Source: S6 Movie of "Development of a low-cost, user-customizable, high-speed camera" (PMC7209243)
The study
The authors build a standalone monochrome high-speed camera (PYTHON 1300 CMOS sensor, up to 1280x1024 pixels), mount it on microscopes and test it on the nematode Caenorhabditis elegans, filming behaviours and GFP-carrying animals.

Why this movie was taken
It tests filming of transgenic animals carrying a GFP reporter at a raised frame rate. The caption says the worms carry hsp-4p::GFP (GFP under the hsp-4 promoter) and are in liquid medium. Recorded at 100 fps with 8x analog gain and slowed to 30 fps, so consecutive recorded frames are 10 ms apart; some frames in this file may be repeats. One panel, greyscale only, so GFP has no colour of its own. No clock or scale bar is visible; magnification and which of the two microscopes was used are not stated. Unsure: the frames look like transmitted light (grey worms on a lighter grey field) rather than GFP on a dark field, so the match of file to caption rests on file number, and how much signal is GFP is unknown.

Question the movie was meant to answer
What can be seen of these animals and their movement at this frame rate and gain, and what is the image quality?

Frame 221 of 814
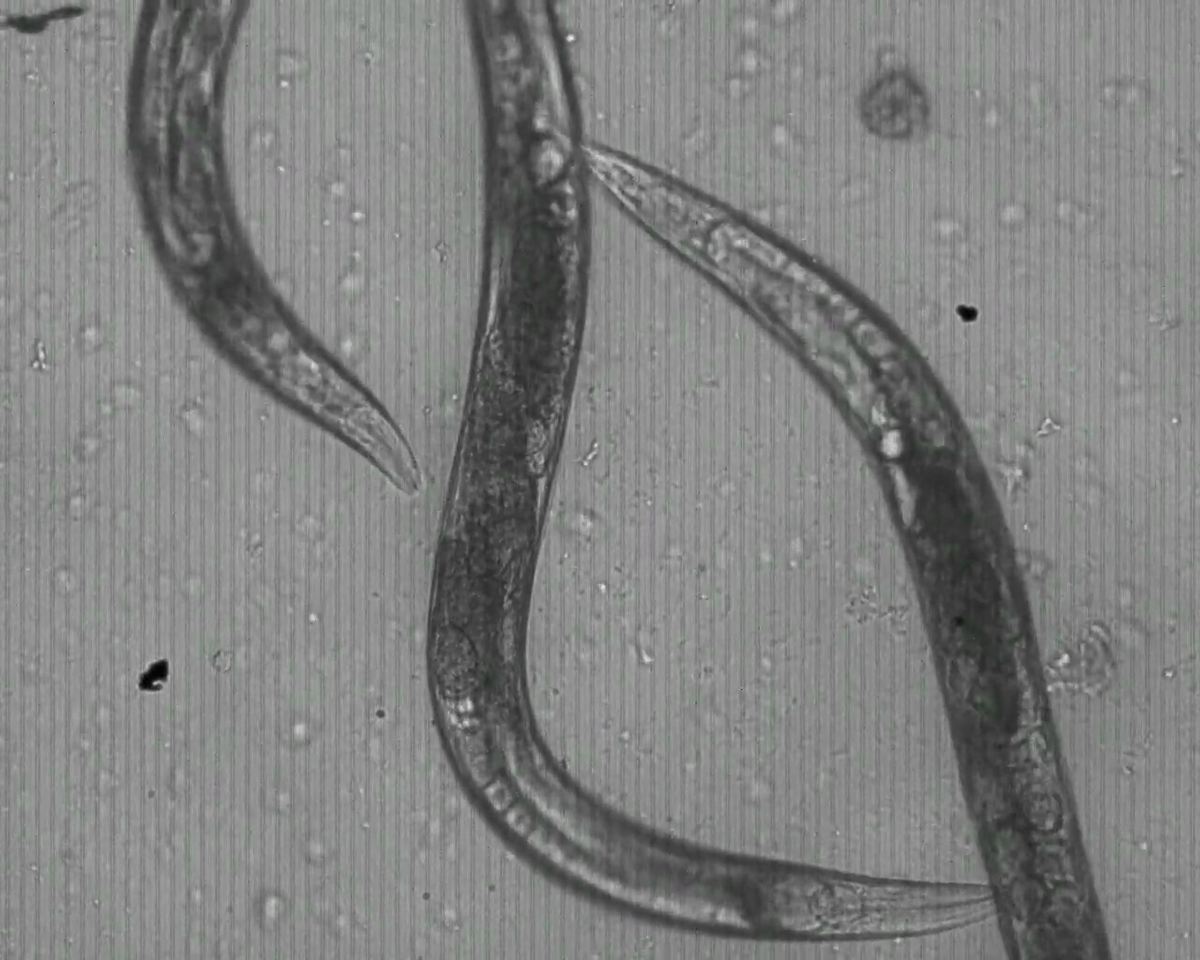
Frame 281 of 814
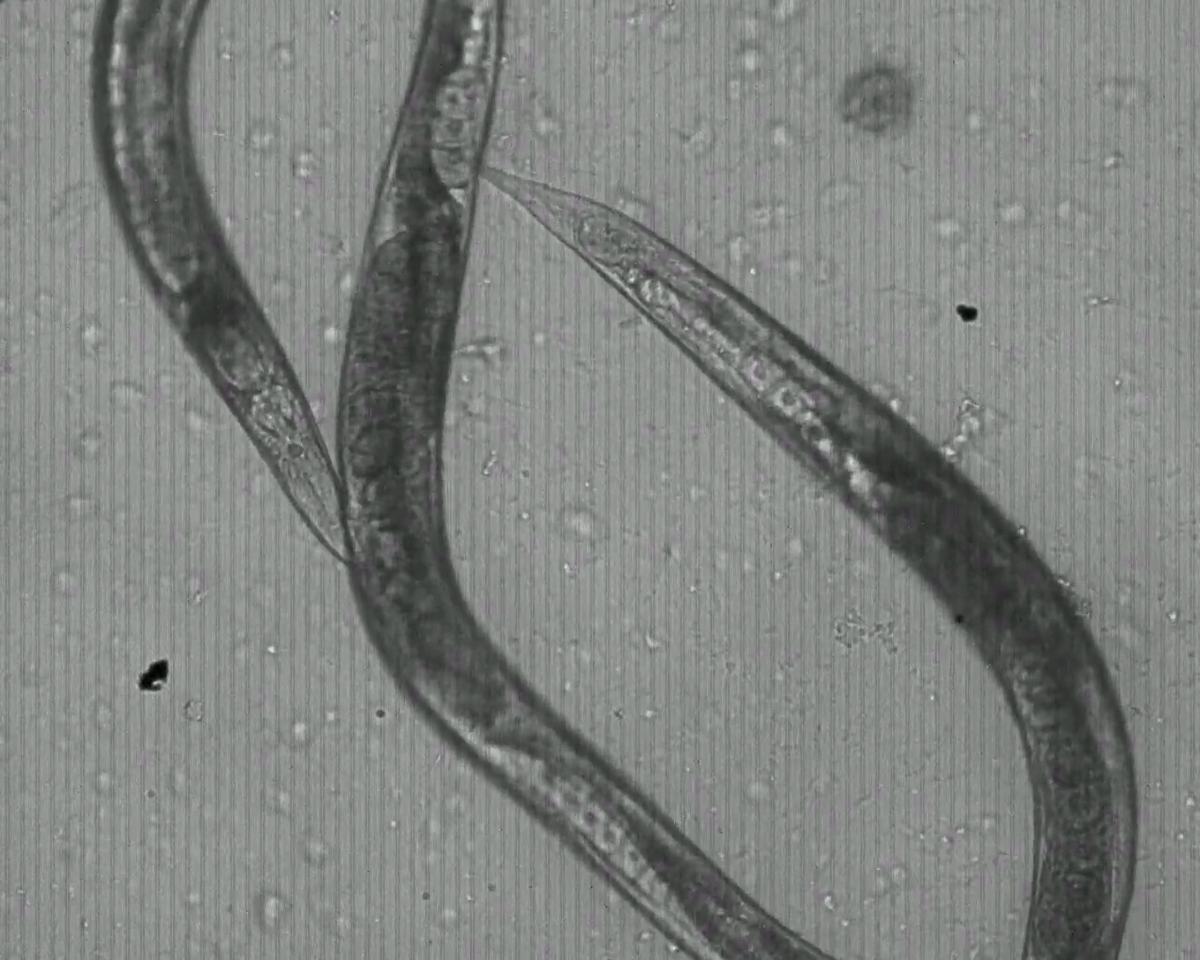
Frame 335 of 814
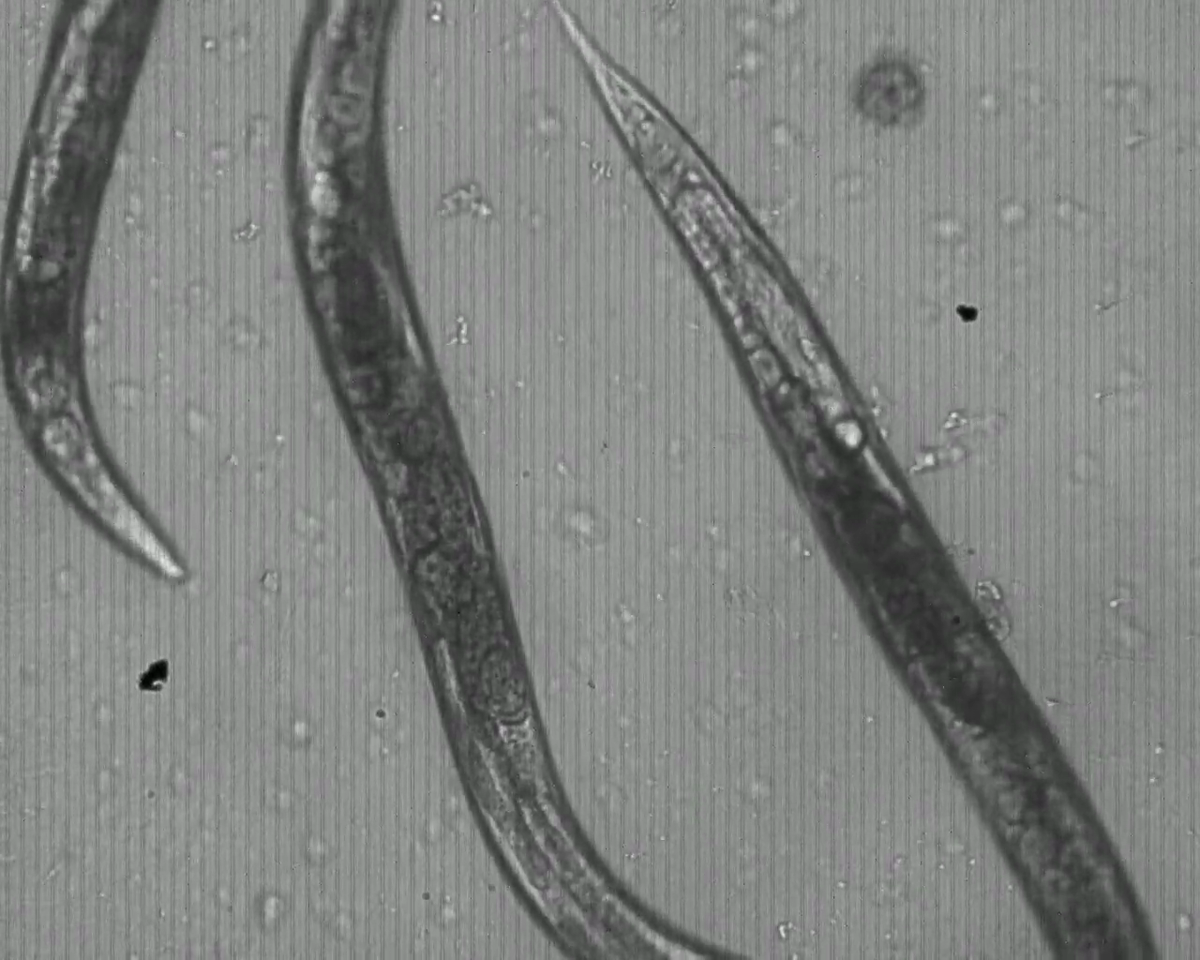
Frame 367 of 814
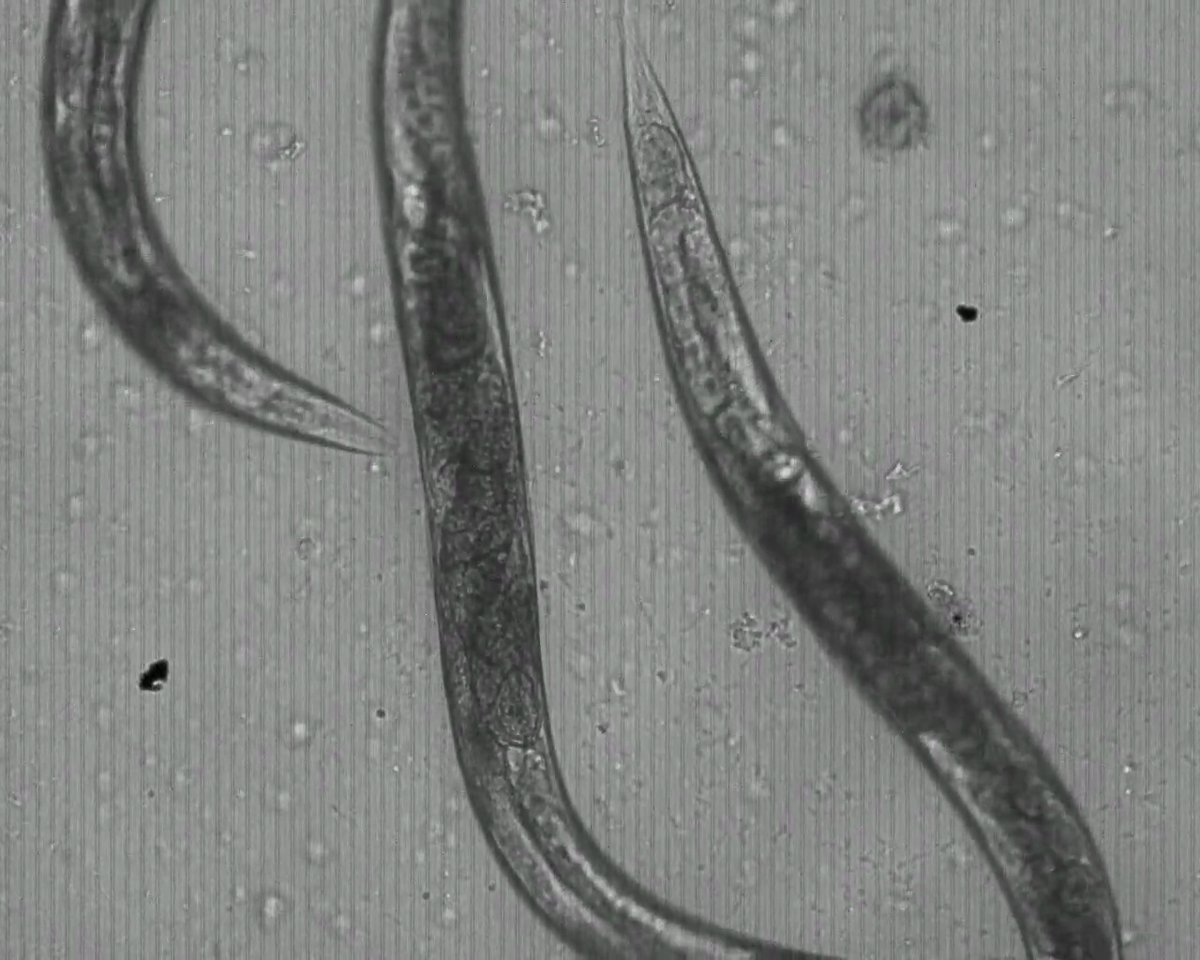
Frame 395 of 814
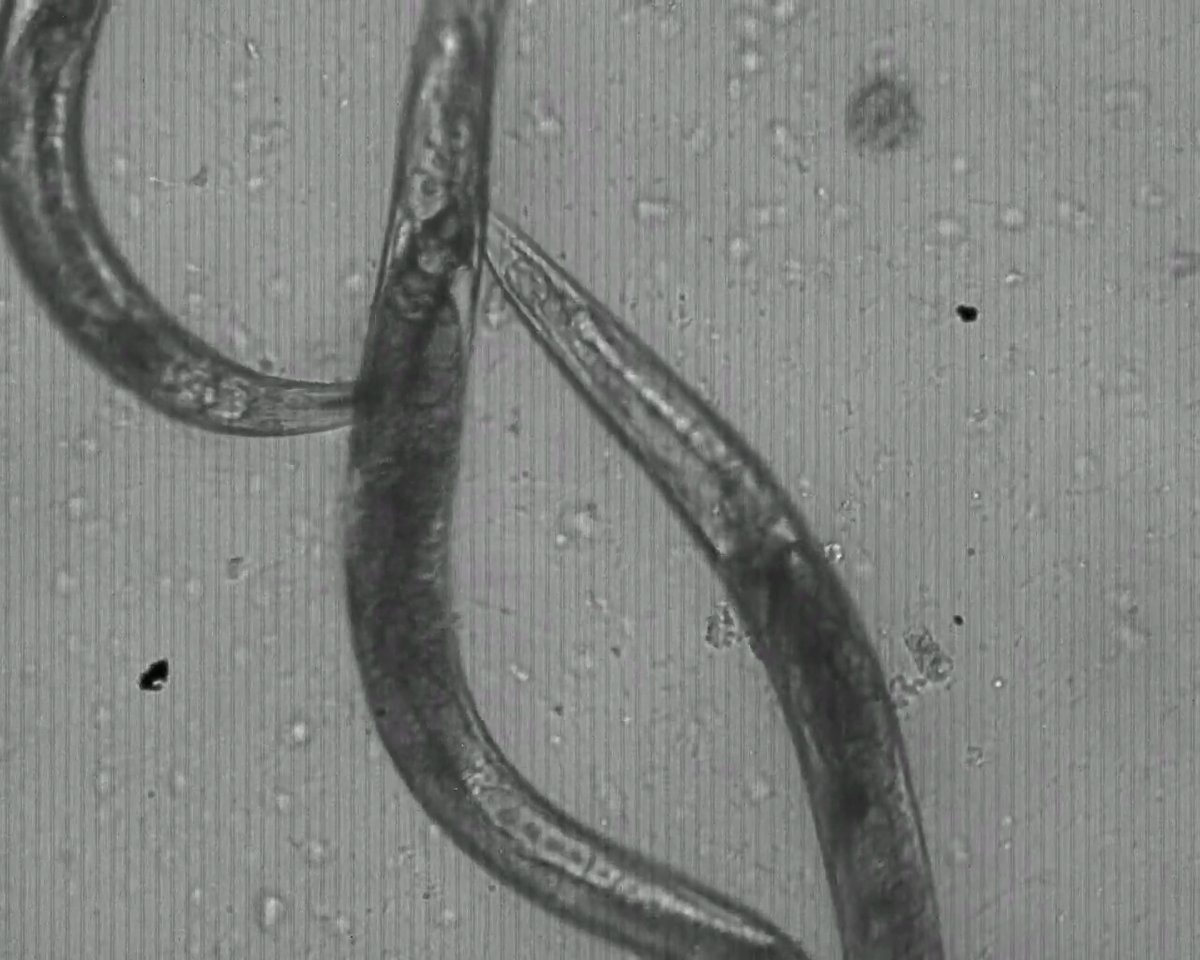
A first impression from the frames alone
The second worm also swaps flanks, so rolling may be shared between animals. Seen: the bright body lies near one flank at 209-256, near the other at 325-372, centrally at 395, and again by the second flank at 581-627. Clear compartments take the first flank at 279-281. A small flank notch or bump, seen on one side near 418 and on the other near 535, may also be changing sides. The notes describe rolling only in the largest worm. Inference: rolling may belong to this strain or to this shallow, crowded liquid rather than to one animal. Whether these are the same structures each time is uncertain, because focus changes.

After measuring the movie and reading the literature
Two of three worms roll right over
Two of the three worms in view turn right over about their long axis, each with its own timing, but this file is probably the paper's own "Rolling phenotype" movie under the wrong caption, so the rolling would be its intended subject.

What cannot be tested comes first. The authors' original files were out of reach, no roller genotype is given, and isolated worms are not available. The cause of rolling is therefore unproven.

The observation itself holds. Two of two measured worms, of three in view, turn over about their long axis. In the second worm the bright body at the gut-gonad junction lies near the right flank at 205-245 and the left at 309-373, while the oocyte-like row lies right at 269-293 and left of centre at 397-421. The bright body is left of centre again at 581-629.

To separate rolling from focus I straightened the bodies and compared strips directly and mirrored. Half a turn in transmitted light should give a mirror image. In the second worm the mirror image wins in 88% of 49 pairs at a lag of 136 frames, the direct image wins in 97% of 40 pairs at 264, and the mirror wins in all 37 pairs at 392. The largest worm is mirrored near 104 frames and returns near 192. One hermaphrodite in S3 was never better mirrored, in 780 pairs, although it barely moves and is a limited control.

Some measurements were less clean. The largest worm turns unevenly: its half-turn takes 64 to 120 frames depending on the start. Several starts in the second worm found weak or no matches, many because frames 422-524 could not be straightened. Still, the partner frame moves later as the start moves later, which favours full turning over rocking. Different periods argue against one flow turning both, but contact was not tested.

The explanation is probably ordinary. The file labelled S5, captioned "Rolling phenotype", shows fluorescent worms thrashing on a dark field, as the S6 caption describes. The file labelled S6 is bright-field and shows rolling. An exchange of files or captions is the likeliest reading, at about 85%. Against it, Methods list no roller strain and the striping suggests the raised gain named in the S6 caption, though fainter stripes appear in the other file too. If the exchange is right, the 100 fps, liquid and hsp-4 labels may not apply here.

Roller mutants and rol-6-marked reporter strains are known to roll, and a rolling frequency is reported for swimming worms. The nearest paper is the source itself, which names a rolling movie without measuring it in the passages read. What remains is a record correction and two turn periods. Sharing is supported for two worms only; strain or crowded liquid as the cause is untested.

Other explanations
Focus bringing different structures into view while gut and gonad keep sides: about 2%. Against: whole strips match their mirror image at half-turn and themselves at full turn. For: focus does change.
Rocking instead of full turns: about 3%. Against: in the second worm the half-turn lag is 128-144 for most starts 177-289, including 273 vs 401 (mirror 0.86, direct 0.16). In the largest worm the lag varies (64-120), but the partner frame moves steadily later as the start moves later (165 to 229, 197 to 293, 229 to 349, 309 to 397, 341 to 413), as an uneven forward turn predicts; a rock mirrored about one turning point would make the partner move earlier. Against full turns: only one or two cycles, and a gap at 422-524.
Shared passive rotation by flow: about 5%. Against: periods near 260 and 192 frames. Contact between worms could still change the rates and was not tested.
Ordinary rolling of non-roller worms in liquid: about 10%. For: PMC6040744 reports a rolling frequency in swimming wild type; the S6 caption says liquid. Isolated worms are not available.

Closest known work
Nearest: PMC7209243, the source (opened by keyword): names a "Rolling phenotype" movie. Left over: turn periods of two neighbouring worms and the probable file exchange; neither is new biology.
PMC7341120 (opened, passages): rol-1 twists the adult cuticle and makes worms gyrate on agar; same kind of phenotype, but in the passages read no turn period of neighbours.
PMC13370748 (opened, passages): rol-6(su1006) in transgenic strains makes worms roll and twist; could explain a rolling strain, genotype here unknown.
PMC6892501 (opened, passages): rol-6(su1006) widely used as a dominant marker.
PMC6040744 (opened, passages): a "rolling frequency" in swimming worms, measured from the bending plane; here internal organs are used.
PMC10939432 (opened, passages): swimming posture; no roll in the passages returned.
A 2018 paper on roll manoeuvres in 3D media is remembered but was not returned by two searches: a lead only.

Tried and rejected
Focus artefact, rocking and shared passive rotation were tested and disfavoured. Not established: handedness (near and far sides cannot be told apart), genotype, true frame rate, effect of contact. Not measured: the third worm (mostly head in view), the cuticle notch, frames 422-524 of the second worm, and S1, S2 and S4. Roll cannot be read in the S5 file.

